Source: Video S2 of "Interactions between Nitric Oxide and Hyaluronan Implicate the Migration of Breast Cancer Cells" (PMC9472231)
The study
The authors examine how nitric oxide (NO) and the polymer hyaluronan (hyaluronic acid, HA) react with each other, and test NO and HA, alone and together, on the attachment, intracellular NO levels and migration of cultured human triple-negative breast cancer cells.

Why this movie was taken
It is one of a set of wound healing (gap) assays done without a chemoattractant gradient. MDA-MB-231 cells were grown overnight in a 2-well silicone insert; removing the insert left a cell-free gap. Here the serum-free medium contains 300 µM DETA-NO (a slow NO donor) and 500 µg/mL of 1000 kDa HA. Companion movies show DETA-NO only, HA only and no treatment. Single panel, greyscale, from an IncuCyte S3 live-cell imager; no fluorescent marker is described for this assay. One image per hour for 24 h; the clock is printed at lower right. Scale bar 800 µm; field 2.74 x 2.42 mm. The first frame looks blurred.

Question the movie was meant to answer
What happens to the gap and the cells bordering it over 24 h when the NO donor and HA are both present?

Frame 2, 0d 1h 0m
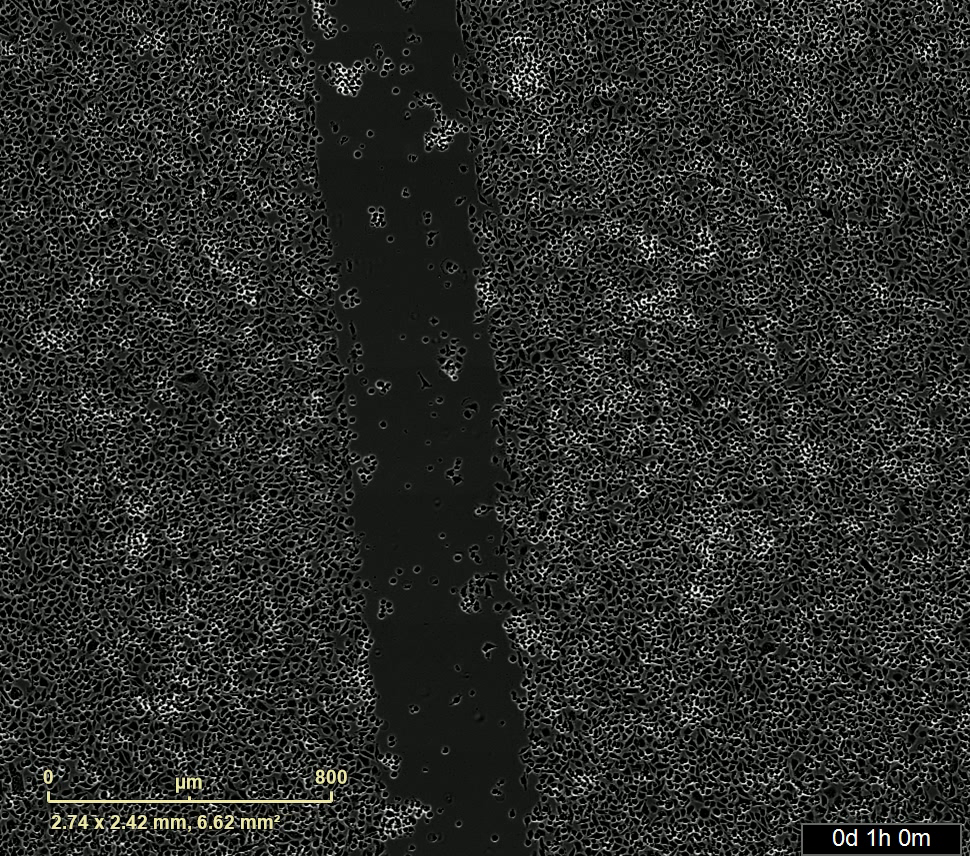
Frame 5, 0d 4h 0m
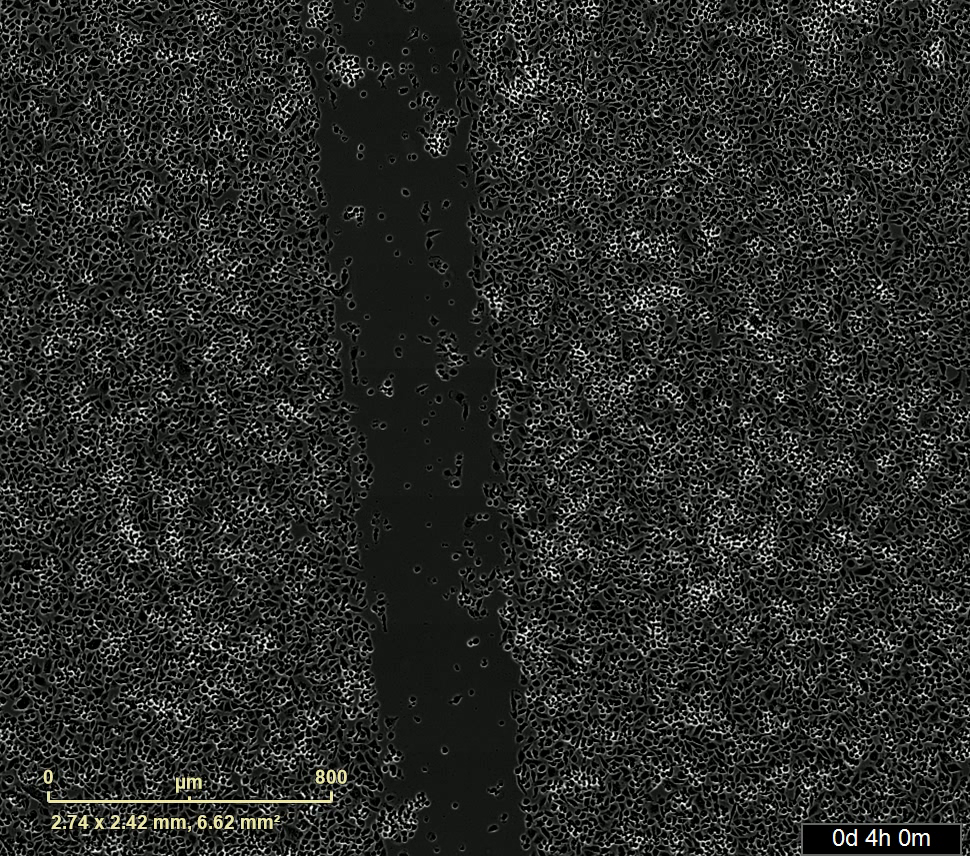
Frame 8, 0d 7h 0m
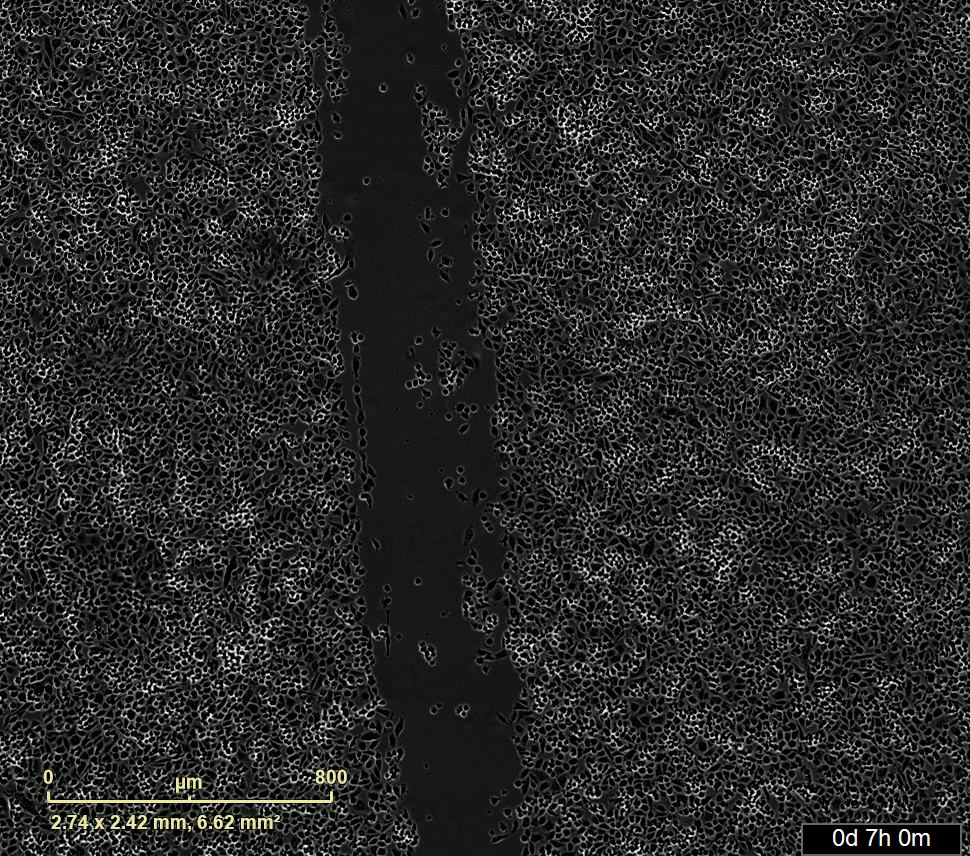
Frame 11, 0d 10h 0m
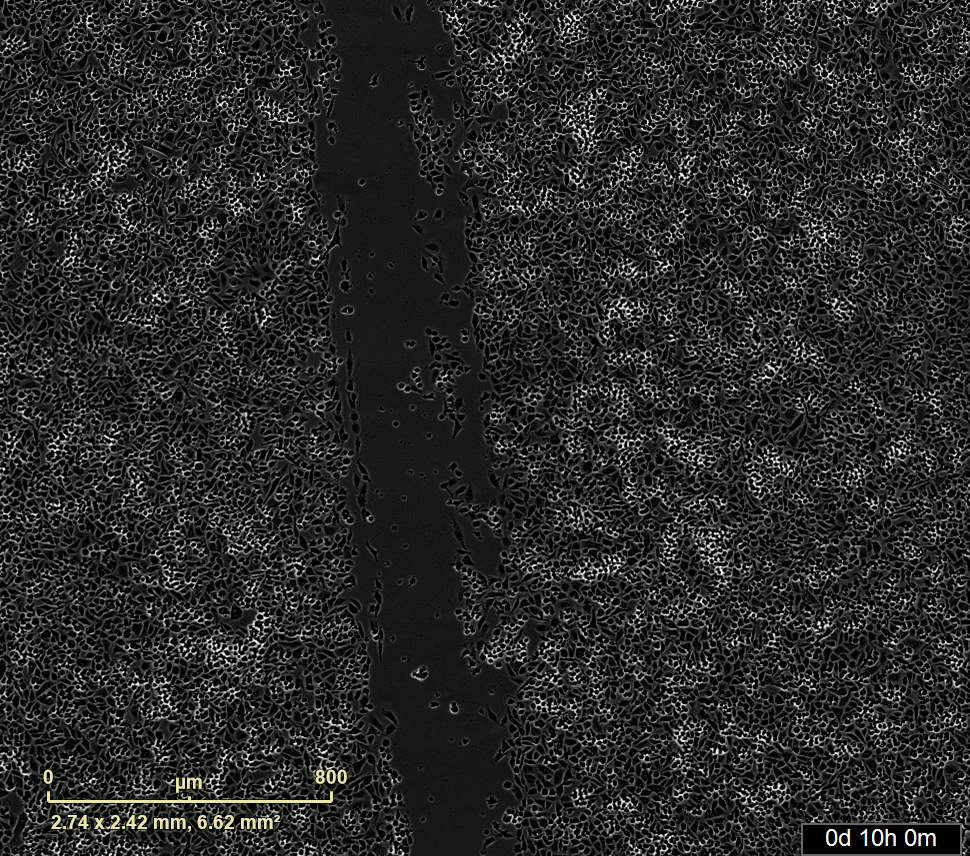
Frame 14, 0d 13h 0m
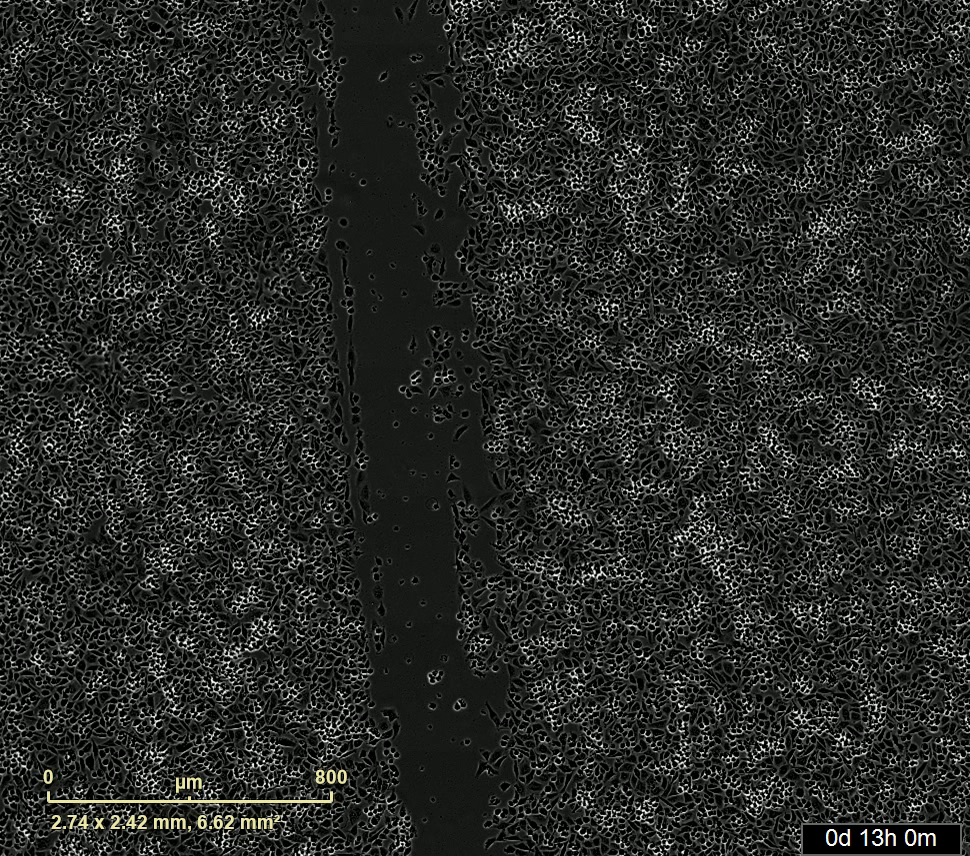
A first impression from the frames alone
NO donor and HA together give less gap filling than either alone, not an intermediate effect. From the notes: loss of cell-free area is about 18% here, about 20% untreated, about 38% with HA only and about 57% with DETA-NO only (to 23 h). If real, each agent promotes filling alone but the combination removes both gains. Simple HA scavenging of NO would lower the NO effect but should leave the HA benefit. Inference: NO-derived oxidants may fragment or modify HA so that it no longer supports CD44-dependent motility, while HA uses up NO, so each would disable the other. Well variation, strays and the 7 h disturbance could also create this ranking.

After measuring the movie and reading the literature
Combined treatment matches hyaluronan alone, not below it
In four movies, one well per condition, breast cancer cells given a nitric oxide donor plus hyaluronan close the gap much less than with the donor alone but about as much as with hyaluronan alone, so the claim that the mixture is worse than either is plotted in the paper but not seen in its movies.

The question was whether MDA-MB-231 cells given a nitric oxide donor plus hyaluronan fill a gap less than with either agent alone. The decisive tests, replicate wells and a focused first frame in the HA wells, cannot be run from the files: there is one well per condition, and both HA movies start out of focus.

Within those limits half the claim is visible. From 1 to 24 h the gap narrows by 72% with DETA-NO and 41% with both, an order kept under every setting: 1 of 1 well pair. The other half is not: HA alone narrows by 43%, and HA minus both spans zero in 8 of 8 settings, with or without the hours around 7 h: 0 of 1 pair. A known amount of gap removed by computer was recovered. The quoted 18% was not reproduced.

Some results lean the other way. A central-band measure puts the mixture 6 points below HA, so a small deficit is possible. By open area the untreated well loses as much as the mixture, because stray cells enter its gap. Only when strays or the 7 h step are discounted is the mixture clearly above untreated. At 7 h all four fields jump and loose cells are redistributed, consistent with plate handling (inferred).

The best reading is that HA blunts the donor's effect and leaves closure at the HA level. The paper's NO dye supports the first part: 500 µg/mL HA brings the donor signal from about 1,020 to 250 (Fig. 10A). Fig. S17 supports the second: HA plus donor is no lower than HA alone, although the donor alone is inhibitory there. Cause is untested in these wells. Mutual disabling needs NO-reacted HA to lose activity; Fig. S18 does not show this, and a review assigns pro-migratory effects to radical-made fragments.

The nearest known result is the source paper. Fig. 12B plots the very ranking: about 35% mixture, 47% untreated, 80% HA, 87% DETA-NO, n = 3, and the text says HA inhibited NO-driven closure. What remains new is a caution: the representative HA movie narrows by about 42%, without the plotted 9-14 h surge, and untreated closure differs fourfold between Fig. 12B and Fig. S18. The averages may come from other wells, so the movies do not refute the plot.

Verdict: inhibition of the NO effect is seen and already published; 'below either alone' is plotted but not seen here; the proposed mechanism is not supported.

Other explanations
1. Mutual disabling (first reader). For: Fig. 12B, n = 3; NO fragments HA; the 6-point band result. Against; Fig. S17; in Fig. S18 pre-reacted HA plus DETA-NO closes about 28%, native HA plus DETA-NO about 19%, untreated about 11%, so NO-reacted HA is not shown to be worse, though no arm gives NO-reacted HA without donor. About 15%.
2. Well variation, strays and 7 h handling leave HA-v-combination undecidable. For: untreated about 47% in Fig. 12B but 11% in Fig. S18; jumps in 4 of 4 wells; open-area untreated values. Against: the DETA-NO difference survives all settings. About 35%.
3. Viscosity slows cells equally in both HA wells. For: both end alike. Against: HA wells close more than untreated once the step is removed. Never tested with an inert polymer. About 5%.
4. Toxicity or sheet loss in the mixture. Bare sheet area 0.6% v 0.4% DETA-NO and 0.3% HA. Below 5%.

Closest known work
PMC9472231 (source, opened): nearest; same experiment, already plots the combination below both agents. Left as new: only that its example movies show HA and combination alike. 
PMC10580390 (opened in passages): same donor and cell line, migration greatest at 300 µM and inhibited by the scavenger hemin; no HA. 
PMC6522846 (opened in passages): review; radicals fragment HA, and small HA promotes migration, against 'fragmented HA loses support'. 
PMC11935252 (not opened): hemin derivatives as NO scavengers. 
Five searches returned no other NO + HA migration study.

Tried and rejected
Largest connected open area: breaks when strays bridge the gap; its untreated and DETA-NO values were not used (its HA and both values, 42 and 41%, agree with the rest). A check tracer kept as a check, including its contrary band result. 0 h as start: impossible. Registration failed in a check, redone in a check. Early-HA, late-mixture kinetics: not robust to the edge cut. Sheet thinning: under 1%. HCC1806: no donor arm, viewed only.

